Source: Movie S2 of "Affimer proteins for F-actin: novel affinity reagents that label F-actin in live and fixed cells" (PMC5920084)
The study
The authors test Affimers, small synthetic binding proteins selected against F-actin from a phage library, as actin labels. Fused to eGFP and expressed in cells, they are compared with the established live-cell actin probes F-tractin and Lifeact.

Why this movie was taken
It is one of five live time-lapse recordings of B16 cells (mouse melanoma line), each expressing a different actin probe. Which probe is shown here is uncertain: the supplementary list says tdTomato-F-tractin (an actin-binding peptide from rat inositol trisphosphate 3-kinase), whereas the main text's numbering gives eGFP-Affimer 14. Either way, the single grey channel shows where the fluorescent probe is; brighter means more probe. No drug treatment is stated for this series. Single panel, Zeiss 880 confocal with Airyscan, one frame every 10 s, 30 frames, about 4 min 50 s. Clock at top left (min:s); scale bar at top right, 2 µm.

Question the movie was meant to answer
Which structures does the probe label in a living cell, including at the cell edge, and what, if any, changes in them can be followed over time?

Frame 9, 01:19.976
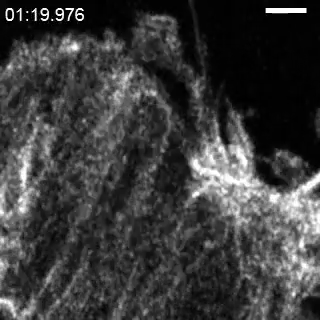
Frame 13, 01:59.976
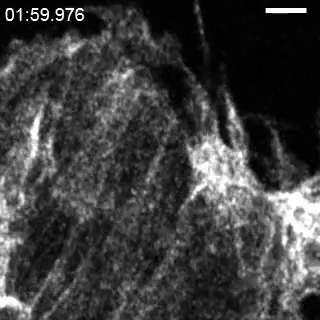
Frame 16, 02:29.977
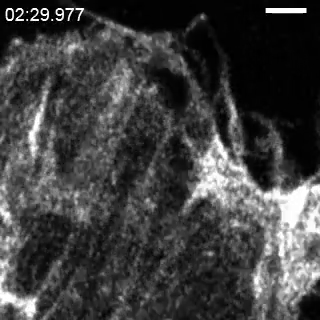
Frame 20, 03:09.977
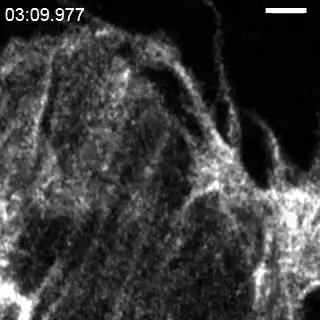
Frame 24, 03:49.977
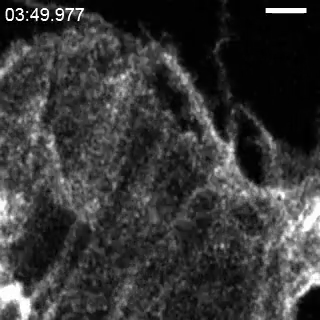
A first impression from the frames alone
An interior actin bundle shifts toward the cell front, against usual rearward flow, then fades and re-forms in nearly the same place. Seen: a streak derived from the wall of a ring moves roughly along its own axis toward the lobe's front through about frame 18. It thins, fragments by frames 23-24, and a bundle of similar tilt is back by frames 26-30. A second bundle at the lobe's apex stays in place, so stage drift does not explain the shift. Known: actin in lamellipodia and lamellae usually flows rearward. Inference: this could be assembly at the front end with loss at the rear, sliding on a dorsal sheet, or a membrane fold travelling forward. Recurrence at one site suggests a persistent template, such as an adhesion, a dorsal ridge or leftover crosslinked filaments.

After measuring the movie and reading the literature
Interior actin streak lengthens forward, dims, then brightens
In one filmed mouse melanoma cell, one bright line of actin inside the cell lengthened toward the cell front at just under 3 micrometres per minute, dimmed by about 60 percent without disappearing, and brightened again on the same line, most likely as part of an ordinary ruffle or ridge.

What is seen is 1 event in 1 cell. A bright actin line appears at about frame 7 beside a U-shaped bright wall and lengthens toward the lobe's front. Its front advances at 2.6-2.9 µm/min, and none of 8 parallel control lines shows such an advance. The first fit, 3.1 µm/min, was too high because the rearmost part does not rise in forward order. The two ends move at different times: the front extends while the rear stays until frame 13 and is then lost. After frame 20 the front part recedes again, which the first reader did not mention.

The second half of the claim needs narrowing. Contrast falls from 127 to 49 and returns to 104, on a line within one pixel of the first, but never reaches the control level of at most 31. The line dimmed and did not vanish, so no template is needed. Nor is dimming and recovery special: a search for it finds 8 other regions in this movie and candidates in all 4 other movies scanned. The full sequence was seen by eye in 0 of 5 others.

Drift, bleaching and global focus change do not explain it. What is untested is the cause. Photoactivation and z-stacks with a membrane marker would decide, and cannot be run here. Texture along the ridge shows no fast movement and synthetic controls work, but a background line also gives zero, so slow sliding stays open.

The favoured inference, at about 60%, is a ridge or edge of a dorsal ruffle that gains actin in front and loses it behind. A neighbouring patch brightens and the area behind darkens, and the line lies at an angle to the stress fibres. Evidence against: the patch's rear border stays in place, and the patch keeps brightening while the streak fades. A plain elongating bundle and a local height change remain serious rivals. Rearward flow in a lamellipodium does not bind a ruffle, so 'against usual flow' is not a paradox.

Fig 6 identifies the movie as F-tractin and shows the streak from 110 s without comment; text and movie list do not report it. The nearest opened paper, PMC4289068, already shows dorsal ruffles that advance, retreat and reappear in place, and PMC5481797 treats them as polymerization fronts. What is left as new is only the form: one straight line, a few micrometres long, in one cell.

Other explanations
1) Straight bundle elongating inside the lamella, filopodium- or microspike-like, no fold: about 18%. For: thin, straight, 4-5 µm, front extension; the patch's rear border is static. Against: U-shaped origin and adjacent patch. Test needed (membrane marker) cannot be run.
2) A tilted or static structure passing through the focal plane: about 17%. For: single plane, no clear texture motion; the patch/behind changes could be height changes. Against: no global focus change. Local height cannot be tested.
3) Bundle sliding bodily: about 4%. For: the frame 11-17 texture lag of 3 px/frame (0.9 µm/min), interval -10 to 3. Against: ends move at different times, contrast is gained.
4) Drift, bleaching or compression: about 1%. Against: checks.
A persistent template is unnecessary: contrast at the minimum was 49 against a null maximum of 21-23 in those frames.

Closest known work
Nearest: PMC4289068 (opened, passages): circular dorsal ruffles on fibroblasts expand, contract, stall near edges and reappear at the same position, recovery as short as one minute. Same: advance, retreat and recurrence in place. Left as new here: only that a single straight, few-µm line in one B16 cell shows it.
PMC5481797 (opened, passages): dorsal ruffles as polymerization fronts, including pinned fronts that move back and forth. Same: outline advance without transport. Differs: ring-scale.
PMC8355319 (opened, passages): ruffles that curl or collapse onto the surface and tentpole filopodia in RAW macrophages. Differs: macrophages, 3D.
PMC10047565 (opened, passages): dorsal filopodia in B16-F1 cells lacking capping protein, embedded microspikes in controls. Differs: mutant; no forward ridge in the passages read.
PMC5920084 (source, opened): motile bundle with Affimer 14; differs in probe and cell.
PMC12936205 (abstract opening only): actin waves guide outward movement in lymphocytes.

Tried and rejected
Drift, bleaching and global focus change: rejected as sufficient. Texture lag to separate sliding from assembly: controls work, but a background line also peaks at 0, so weak. One travelling fold: rear border does not move with the streak, which counts against the simplest form of the favoured reading. Stress fibre as track: angle differs and fixed-line contrast is negative before frame 8. The 3.1 µm/min fit over the full axis was replaced by 2.6-2.9. Automated dim-and-return search: finds the streak but also many other regions in every scanned movie, so it is not specific. Structure-tensor angles were not relied on; line-search angles were used.

